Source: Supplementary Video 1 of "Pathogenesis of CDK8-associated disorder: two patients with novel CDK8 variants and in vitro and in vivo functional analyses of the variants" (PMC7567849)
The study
The authors report two patients with de novo missense variants in the kinase domain of CDK8. They test the variants with a kinase assay in cultured cells and by injecting human CDK8 mRNA into zebrafish embryos, and separately treat zebrafish with Senexin A (2 µM), a chemical inhibitor of Cdk8 and its paralogue Cdk19.

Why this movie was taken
It is one of two videos, S1 and S2, cited together for the inhibitor experiment, which compares Senexin A-exposed fish with control fish. The caption does not say which this is; S1 may be the control, but this is unsure. One live fish is shown in a single panel, apparently in transmitted light, with no fluorescent marker described; colours are those of the animal itself. The age in the video, frame interval and playback speed are not stated. A small scale bar at top left, printed upside down, reads 100 µm.

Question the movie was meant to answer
What do the heart and the blood circulation look like in this fish, for comparison with the other treatment group?

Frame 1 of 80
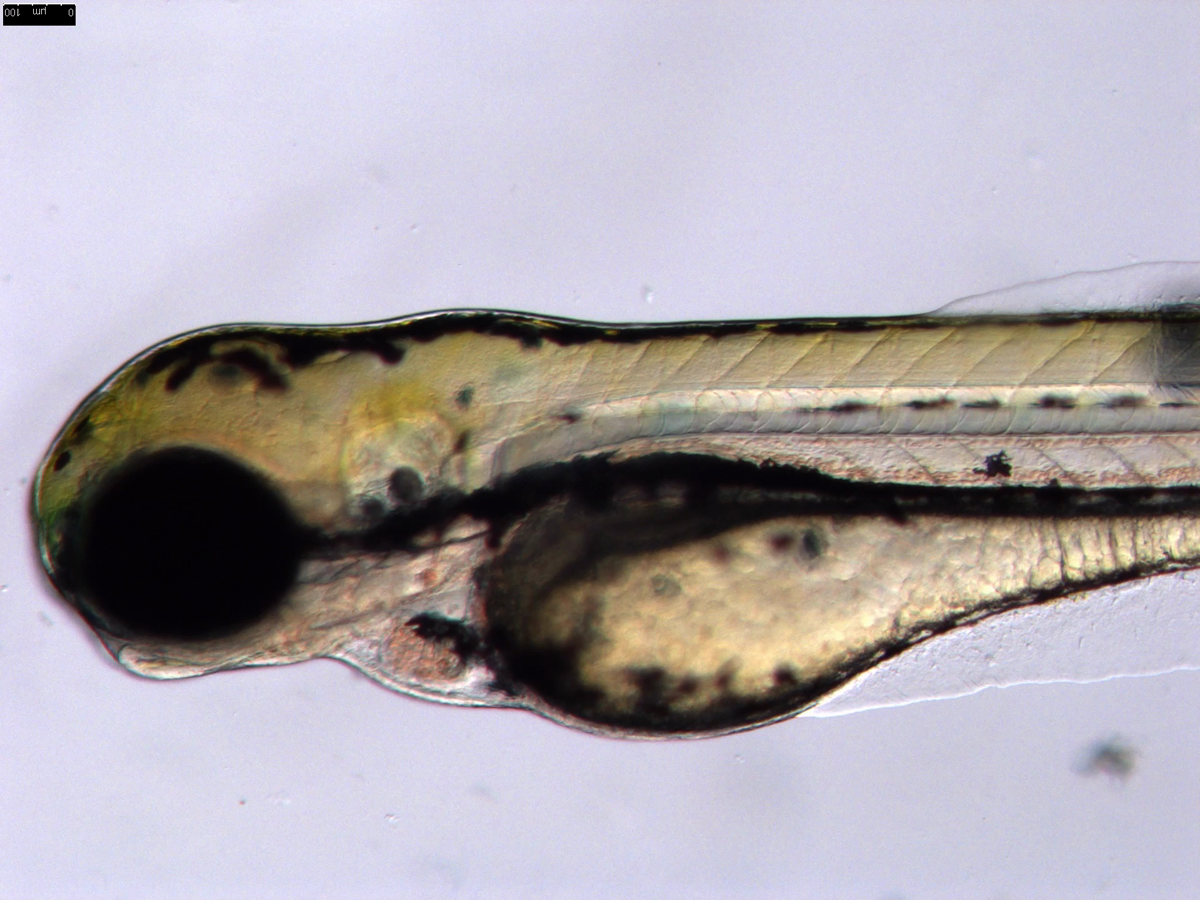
The circulation of this zebrafish larva is driven by a two-chambered heart lying below the throat, just in front of the yolk. Normally the sinus venosus fills the atrium, the atrium fills the ventricle, and the ventricle ejects through the outflow tract into the gill-arch arteries. From there blood reaches the head and the dorsal aorta, and it returns through the cardinal veins and across the yolk. Cdk8 and Cdk19 are alternative kinases of the Mediator complex, which connects transcription factors to RNA polymerase II. Blocking them with Senexin A could therefore disturb the gene programmes that build the heart, and this fish is one side of that comparison, treatment unknown.

The body plan looks well formed: straight trunk, regular chevron-shaped myotomes, vacuolated notochord, pigmented eye and substantial remaining yolk, probably about three days old. Haemoglobin tints the heart, so red cells have been made and are inside it, and a similar tint under the notochord marks the axial vessels. The pericardium bulges only modestly, without the marked swelling that often accompanies heart failure in larvae. Melanophores cover part of the heart, so the chambers are hard to separate. One still cannot show beating or flow; those need the following frames.

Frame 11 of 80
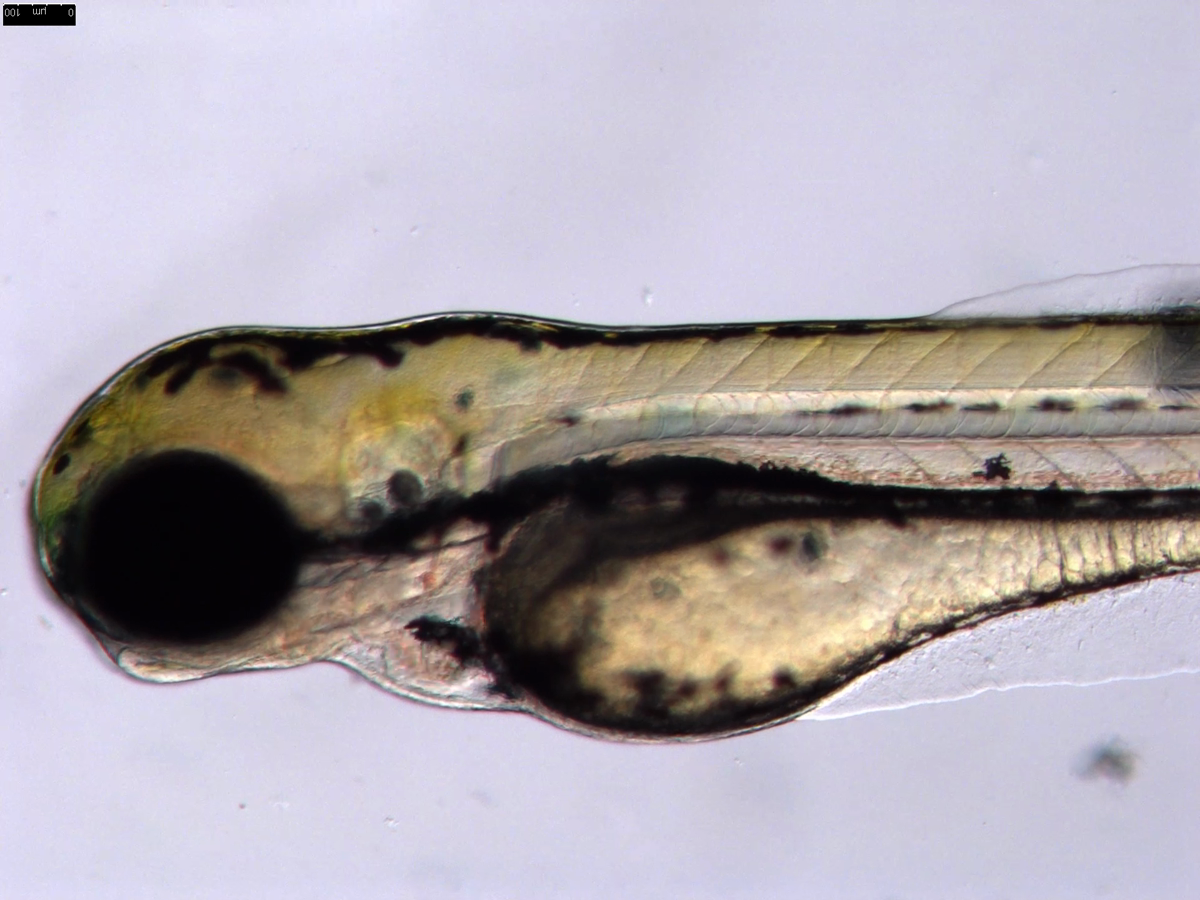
The heart is beating and blood is circulating through the trunk. The ventricle, probably the front red-cell-filled chamber, is full at frame 1, refills at frames 5 to 6 and again at frame 10, and is nearly clear of red cells in between. In the current frame it is ejecting, so its blood pool is paler within a clear rim of myocardial wall and pericardial fluid. Between beats a small dense pool gathers beside the yolk just before the front chamber floods, as expected if the atrium passes its blood forward. The pericardial outline barely changes, so the chambers are contracting and the fish is not simply shifting.

Red cells stream toward the heart in the posterior cardinal vein, about 34 µm per frame, so venous return feeds each refill. Each contraction normally reflects an action potential spreading through coupled cardiomyocytes, with calcium entry activating the sarcomeres. A beat takes about four frames, but without a frame interval this is not a rate in seconds, and it does not reveal the treatment.

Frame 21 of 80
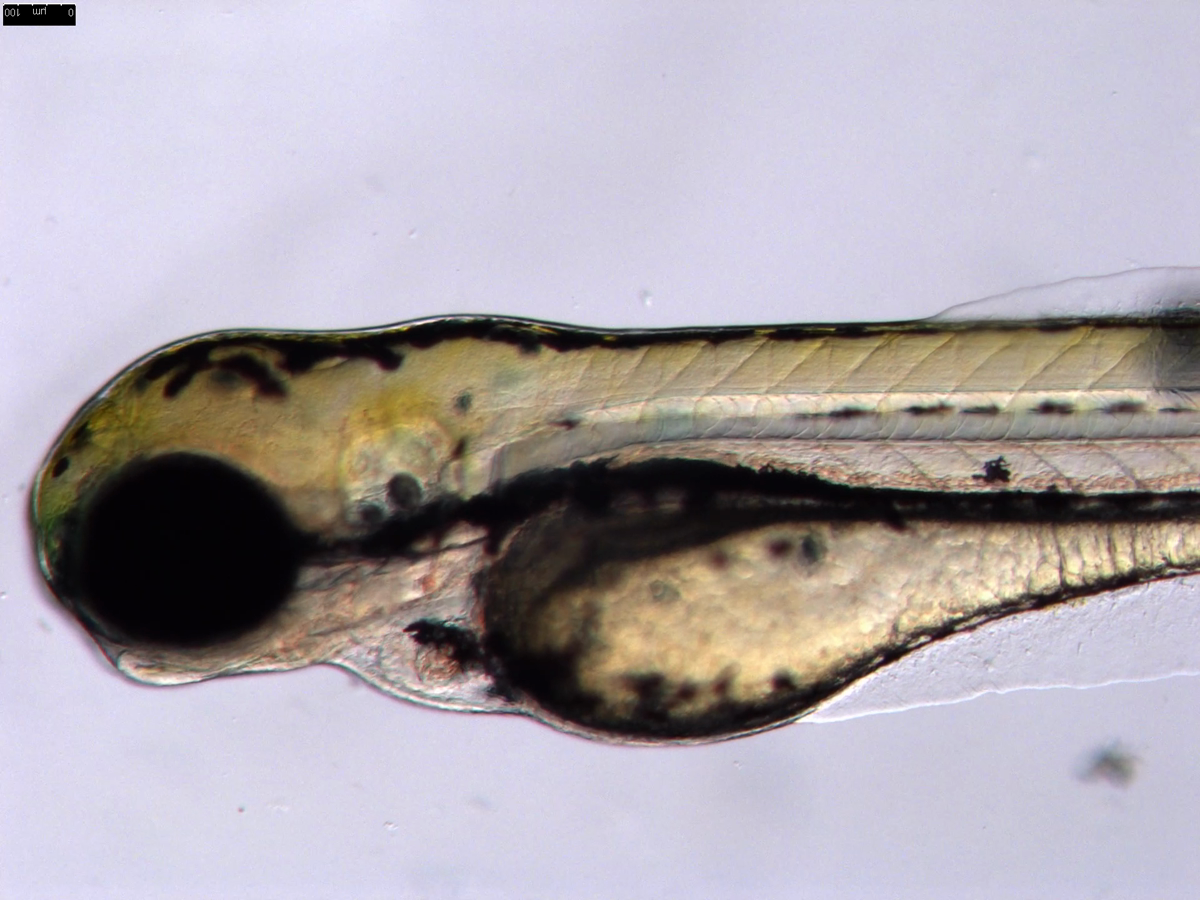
The heart keeps a regular two-step cycle in which blood passes from a chamber beside the yolk, probably the atrium, into the ventricle in front of it. The ventricle is empty at frames 12 to 13, full at 14, empty at 17, full at 18 and empty again now. In each empty phase a compact, dense red-cell pool builds up beside the yolk behind a clear curved wall, and it clears as the front chamber floods. The current frame catches this moment before filling: the ventricle is contracted and pale, and the atrial pool is compact and round. Melanophores still hide the valve and the back of the atrium.

The ventricle regains a similar fill each time, with no missed beat. The trunk shows where this output goes. Red cells in the dorsal aorta shift tailward while the ventricle refills, and those in the cardinal vein below keep moving headward. Cells also pass through the intersegmental vessels between the myotomes, so peripheral perfusion is established. The pericardial outline is steady.

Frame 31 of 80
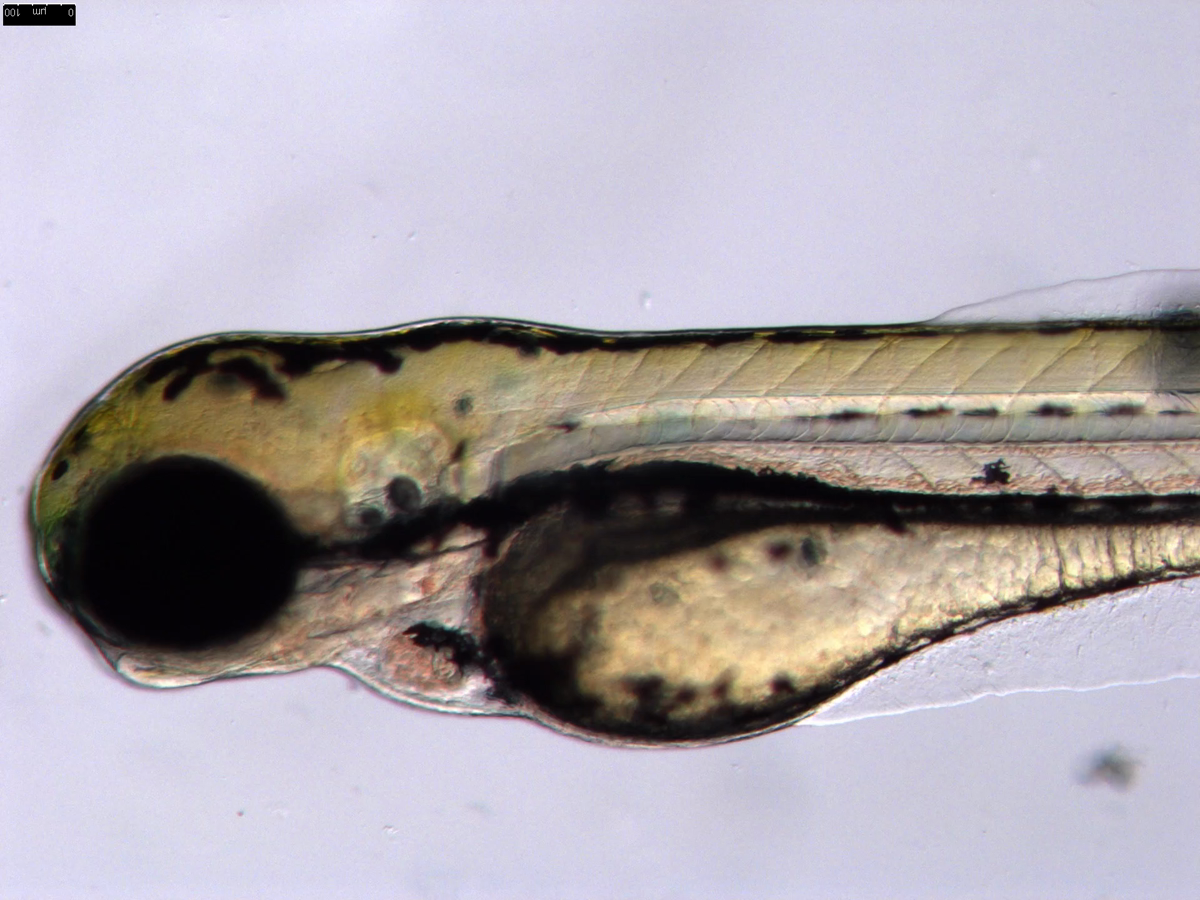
The heart completes two more beats and ends with the ventricle full. The ventricle fills at frames 22 to 23, 27 and 31, and empties at 25 and 29. The dense pool beside the yolk peaks at frames 22, 26 and 30, at or one frame before each filling. This repeats the order atrium, then ventricle, that a conducting heart should show. The beats stay evenly spaced at a little over four frames, so pacemaker firing and conduction look steady.

In the trunk, perfusion differs between small vessels. In one intersegmental vessel above the front of the yolk, a train of red cells creeps down from the back toward the axial vessels over these frames, much more slowly than cells in the cardinal vein. Flow in that direction marks it as probably a venous segment; in other work about half of intersegmental vessels become veins (PMC6737902). Neighbouring segments carry faster, scattered cells. The cardinal vein still runs headward at about the same speed, and the pericardium shows no swelling.

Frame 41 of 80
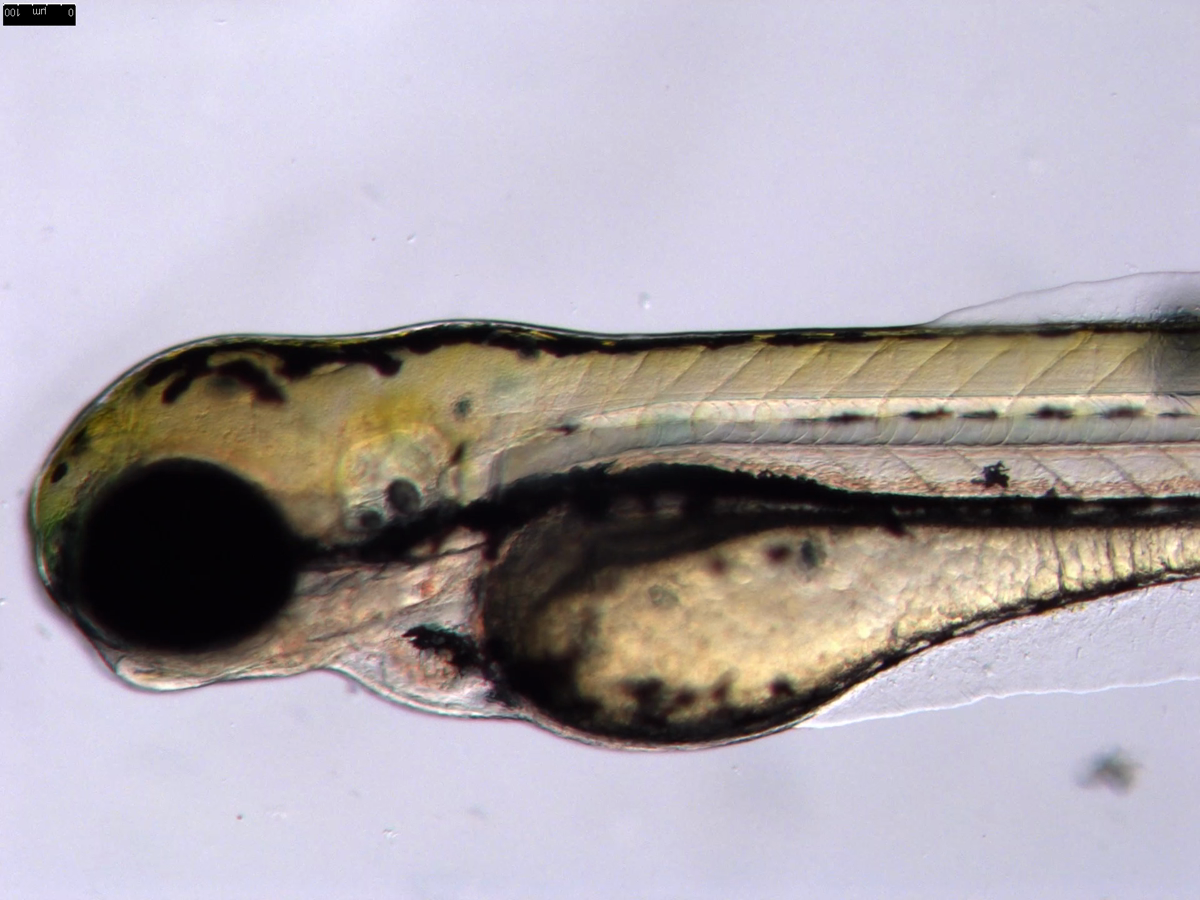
The ventricle empties, refills twice and is ejecting again in the current frame. It is nearly clear of red cells at frame 33, full at 35, empty at 38, full at 39 to 40, and its pool is now pale and streaky as blood leaves toward the outflow tract. The small dense pool at frame 34, inside a clear curved wall beside the yolk, is not a shrunken ventricle: the front chamber is already empty, and that pool is followed at once by ventricular filling. It is therefore probably blood in the atrium about to cross the valve.

The tint along the front of the yolk, where the common cardinal vein should run, does not visibly rise and fall with the beat, so it gives no sign of the atrium filling while the ventricle ejects. Venous return is better shown in the trunk, where red cells in the cardinal vein keep moving headward at the earlier speed. Filling matches earlier beats and the pericardium has not enlarged.

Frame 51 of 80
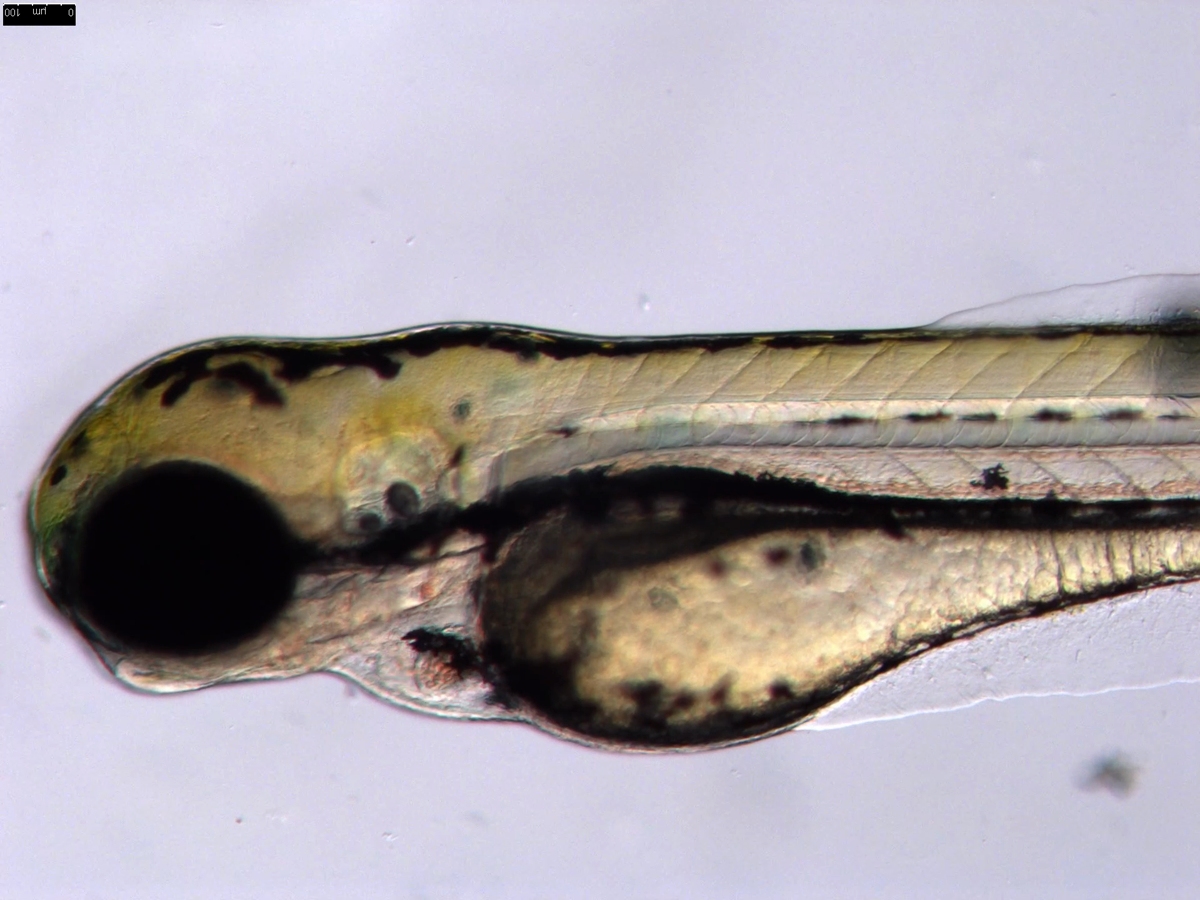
The heart completes two more beats, and the current frame shows the two chambers out of step. The ventricle is contracted and pale, while a dense red-cell pool with a clear rim lies beside the yolk. The same picture occurs at frames 43 and 47, each one frame before the ventricle floods at 44 and 48. The dense pool is thus probably the loaded atrium about to drive blood through the valve, and the crowding of red cells fits an atrium that is full or beginning to contract. When the ventricle is full, the chamber beside the yolk shrinks to a small clear ring, as expected of an emptied atrium. This alternation is what the delay of conduction at the atrioventricular canal normally produces.

The ventricle regains its earlier fill, with no pause or dilation. Red cells move tailward in the dorsal aorta while the ventricle refills and headward in the cardinal vein, so output and return both continue. The pericardium is steady, and nothing here identifies the treatment.

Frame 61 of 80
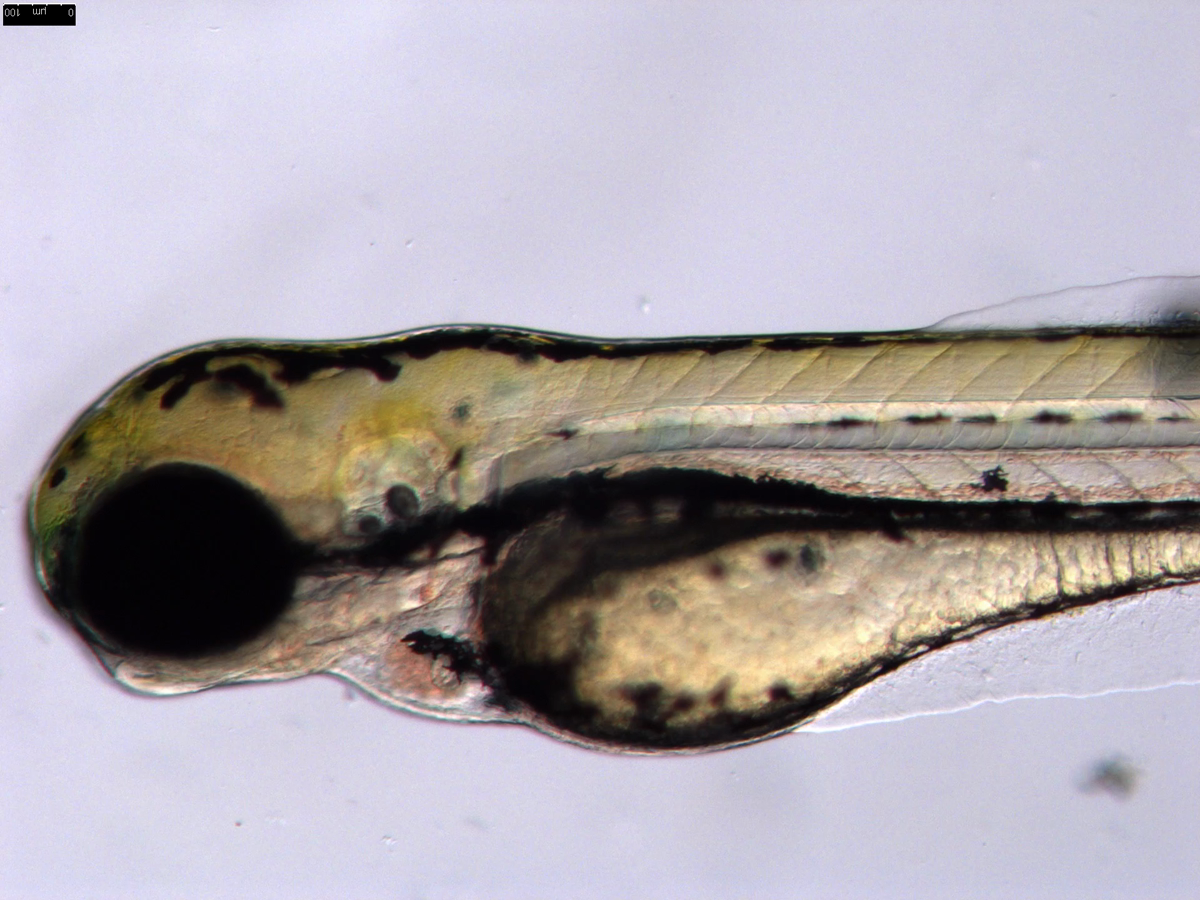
The ventricle fills at frames 52 to 53, 56 to 57 and 61, emptying at 55 and 59, and ends distended with blood. At frame 60 the dense pool is packed beside the yolk behind a curved wall while the front chamber is pale; one frame later the front chamber is full and the space behind it is a small, pale, grainy ring. Blood has therefore crossed from the probable atrium into the ventricle within about a quarter of a beat, and the ring is the emptied atrium or the valve region. Such rapid transfer fits atrial contraction topping up a relaxed ventricle, with no sign of blood returning to the atrium as the ventricle fills. Melanophores hide the valve itself, so slight leakage could be missed.

The ventricle reaches about its earlier filled size and the pericardium does not swell. Red cells continue tailward in the dorsal aorta and headward in the cardinal vein, so the pump is sustaining flow through the trunk.

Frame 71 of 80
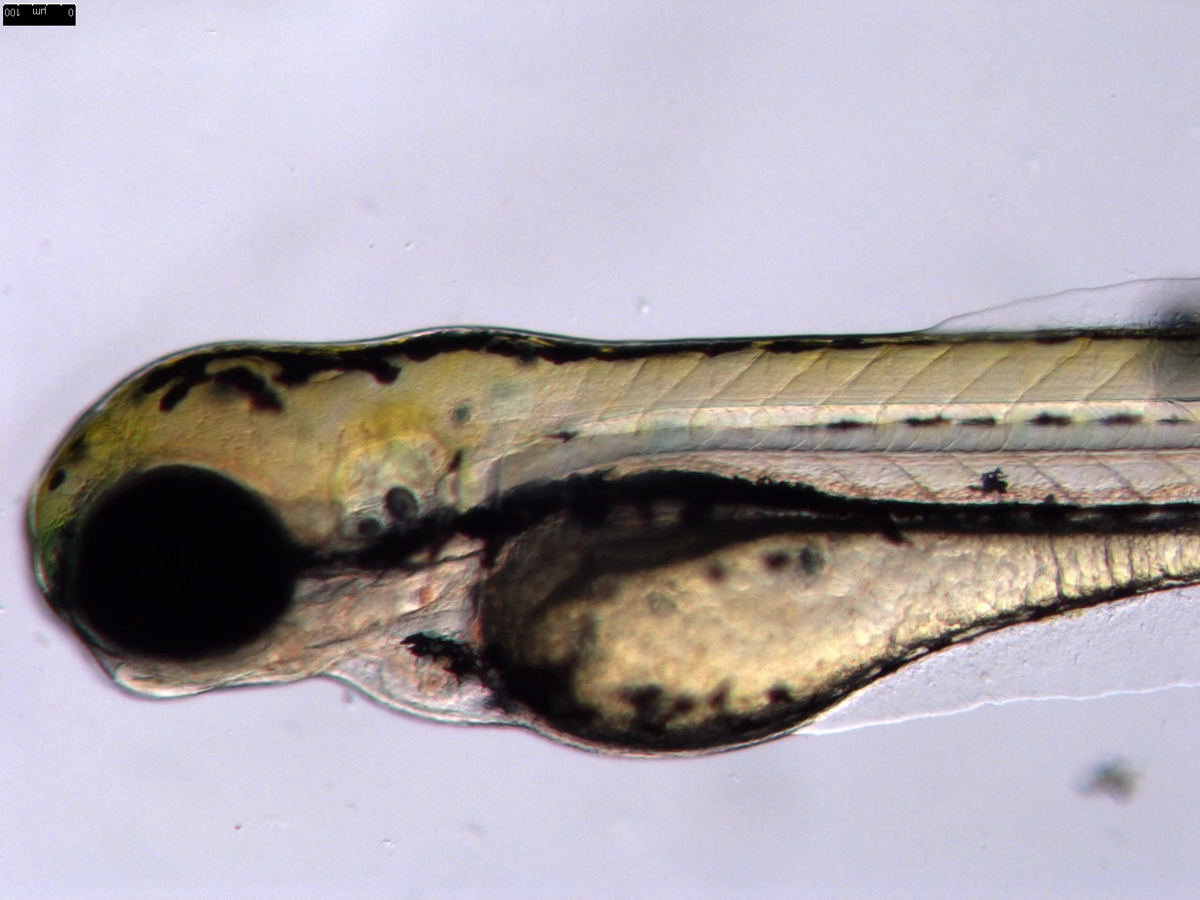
The heart completes two more refillings, at frames 65 and 69, and in the current frame the ventricle has nearly finished ejecting, leaving a small, pale blood remnant beneath the melanophores. The dense pool beside the yolk peaks at frames 64 and 68, one frame before each refilling, so the atrium again loads first and the ventricle follows. One pale ventricle spans two frames (63 to 64) only because the beat, about 4.3 frames long, is not a whole number of frames; the spacing of beats has stayed even since the start, which argues against arrhythmia or conduction block.

The filled ventricle regains a similar size and the pericardium is unchanged, suggesting that venous return matches ejection. In the trunk, red cells keep moving tailward in the dorsal aorta during refilling and headward in the cardinal vein. The reddish patch behind the throat persists without a clear matching pulse. None of this settles the treatment.

